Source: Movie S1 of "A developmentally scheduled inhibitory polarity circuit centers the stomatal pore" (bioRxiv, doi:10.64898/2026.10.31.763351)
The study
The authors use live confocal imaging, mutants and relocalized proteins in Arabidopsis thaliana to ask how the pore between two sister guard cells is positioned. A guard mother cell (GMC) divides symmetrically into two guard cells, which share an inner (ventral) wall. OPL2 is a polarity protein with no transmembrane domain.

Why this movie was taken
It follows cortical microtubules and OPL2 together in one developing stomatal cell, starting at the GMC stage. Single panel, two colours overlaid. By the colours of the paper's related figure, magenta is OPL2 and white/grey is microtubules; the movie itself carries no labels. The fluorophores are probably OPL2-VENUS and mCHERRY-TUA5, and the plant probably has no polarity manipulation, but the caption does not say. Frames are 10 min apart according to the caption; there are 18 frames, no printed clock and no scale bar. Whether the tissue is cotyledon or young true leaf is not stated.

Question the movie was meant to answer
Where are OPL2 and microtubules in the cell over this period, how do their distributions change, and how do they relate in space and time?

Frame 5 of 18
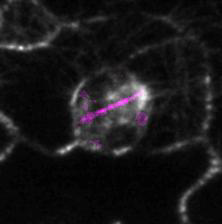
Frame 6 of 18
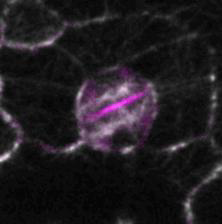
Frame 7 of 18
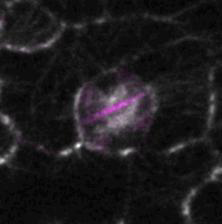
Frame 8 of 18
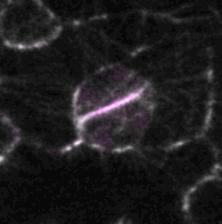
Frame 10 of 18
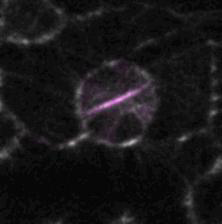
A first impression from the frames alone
The first ventral microtubule array starts densest away from the OPL2 peak and only later matches it. Seen: in frames 6-7 OPL2 is strongest along the central stretch and weak or diffuse at the first-attached end. When the microtubule array appears in frame 8, it is dense right up to that OPL2-poor end, runs into the cortical signal there, and is weaker at the late end. In frame 9 it is even and reaches both ends; by frame 10 both ends have thinned. Inference: the array may be built in two steps. First, microtubules enter or nucleate without following OPL2 density, perhaps from the parental cortex at the older junction. Then they are kept only in the OPL2-rich centre. In that case OPL2 would act in selective retention rather than initial recruitment, which the background does not distinguish. A plane shift that catches one end better in frame 8 is the main alternative.

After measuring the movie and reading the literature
New guard-cell microtubules start wall-wide, then centre
In the one dividing stomatal cell filmed here, microtubules first line almost the whole new wall between the two guard cells while the polarity protein OPL2 is already strongest in the middle, and within 10-20 minutes they thin at both ends; the claim that they begin densest at the first-attached end does not hold up.

What cannot be decided comes first. Whether OPL2 retains microtubules or recruits them needs plus-end or turnover data, loss of OPL2 and z-stacks of many cells. The movie has one cell, at 10-min steps, without labels. The other movies give no clean test: S3's two stomata were measured, one shifting from end-to-end towards the centre and one hardly changing, with clipped signal and possible MUS bleed.

When a guard mother cell divides, the phragmoplast builds the wall that the guard cells will share, and a new microtubule array forms against it. The first reader proposed that this array begins densest where OPL2 is poorest, at the first-attached end, and later comes to match OPL2.

In this cell (1 of 1) half of that is seen. The plate reaches the left cortex first, and the last bright phragmoplast is on the right in frames 4-5. By frames 6-7 OPL2 peaks at the centre and both ends stand at 0.3-0.43 of it. In frame 9 microtubules at both ends are about 0.9 of the centre, against 0.45-0.57 for OPL2, and clipping makes that OPL2 gradient look too shallow. In frame 10 the microtubule ends fall to 0.5, and by frame 13 to 0.2-0.25. Brightness outside the cell is steady over frames 7-10. One measurement disagrees: the integrated microtubule-OPL2 correlation is already +0.43 in frame 8, before dropping and rising again.

'Densest away from the OPL2 peak' fails. In frame 8 the left end equals the centre (0.94). Its excess over the right end, 1.30, vanishes with slightly inner bins (0.95) and lies where the wall meets a bright cortical junction. OPL2 is not measurably poorer on the left than on the right. Focus, junction signal or a late-clearing right end each explain the difference.

The source paper already shows much of what survives. Fig. S13A-B, one wild-type cell, plots a broad plateau at 30 min narrowing to a central peak by 60 min beneath an OPL2 peak present at 15 min; S13C shows pole-to-pole microtubules becoming central. But in the S13B cell the wall ends are already low at 30 min, so the nearly even stage is seen in 1 of 2 wild-type cells. Faint microtubules at 15 min there lean away from the residual phragmoplast, a weak hint for the first reader. The text stresses alignment and calls the wild-type order hard to resolve.

Microtubules starting along new cell edges after cytokinesis are known (PMC3212562). The best reading is an ordinary wall-wide array after division that is then focused where OPL2 peaks. Flattened OPL2 with flattened microtubules (fig. 5B) fits both retention and recruitment.

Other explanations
1. Focus or tilt makes the left end brighter in frame 8. For: the left bias depends on bin choice and is gone in frame 9; slight background dip over 7->8. Against: does not easily give near-even ends in frame 9 as well. Probability 0.5 for the left-right difference, 0.15-0.2 for the whole broad stage.
2. Parental cortical or junction signal inflates the left end. For: the excess is in the outermost bin and runs into the lower-left cortex. Against: inner bins in frame 9 are still 0.99 and 0.87 of the centre, so it does not make the broad stage. Probability 0.5 for the left excess.
3. OPL2 recruits MTs from the start with a saturating or delayed response. For: OPL2 is low but present at the ends; in fig. 5B raised, flattened OPL2 goes with unfocused MTs. Nothing here separates this from retention. Probability 0.35.
4. Ordinary post-cytokinetic nucleation at new cell edges, not set by OPL2, followed by focusing. For: PMC3212562. Against: no nucleation marker here. Probability 0.3.
5. The late end lags because the phragmoplast left it last (bright right end in frames 4-5). It would explain R/C 0.72 in frame 8 without OPL2. Probability 0.3.
Rivals are not mutually exclusive.

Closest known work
Nearest: the source preprint 10.64898/2026.10.31.763351 (opened). Same: fig. S13A-C already shows broad or pole-to-pole MTs becoming central under OPL2. Left as new: only a nearly even end-to-end MT stage lasting about 2 frames while OPL2 is centre-peaked, in 1 cell.
Nearest other paper: PMC3212562, Ambrose and Wasteneys 2011 (opened). After cytokinesis gamma-tubulin complex proteins gather at edges of new crosswalls and 88.8% of EB1 comets there move away from them (12 pavement cells); one example is from the guard cell lineage. Same: MTs start along a new wall's edge. Differs: no OPL2, no later narrowing to the pore site.
PMC13342852 (opened at passages): MT alignment in GMCs before division; the passages read do not follow ventral arrays.
PMC10328556 (not opened; abstract opening only): a stomatal polarity domain depleted of stable MTs in asymmetric divisions; related logic, opposite sign.
Searches for older stomatal microtubule papers gave no open copy, so an earlier description may exist.

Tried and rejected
An automatic circle-and-line fit misplaced the outline in several frames, so endpoints were set by hand and jittered. Integrated MT intensity was dropped for frames 5-7 because perinuclear MTs lie in the flanks. OPL2 profiles in clipped frames (8, 9, 12-15) were not used for matching; the apparent double OPL2 peak in frames 12-15 is probably clipping. OPL2 band width as a focus test gave no clear left-right difference (about 5-7 px). Movie S3 was measured and rejected as a test: clipped centre, possible MUS bleed, mixed result.

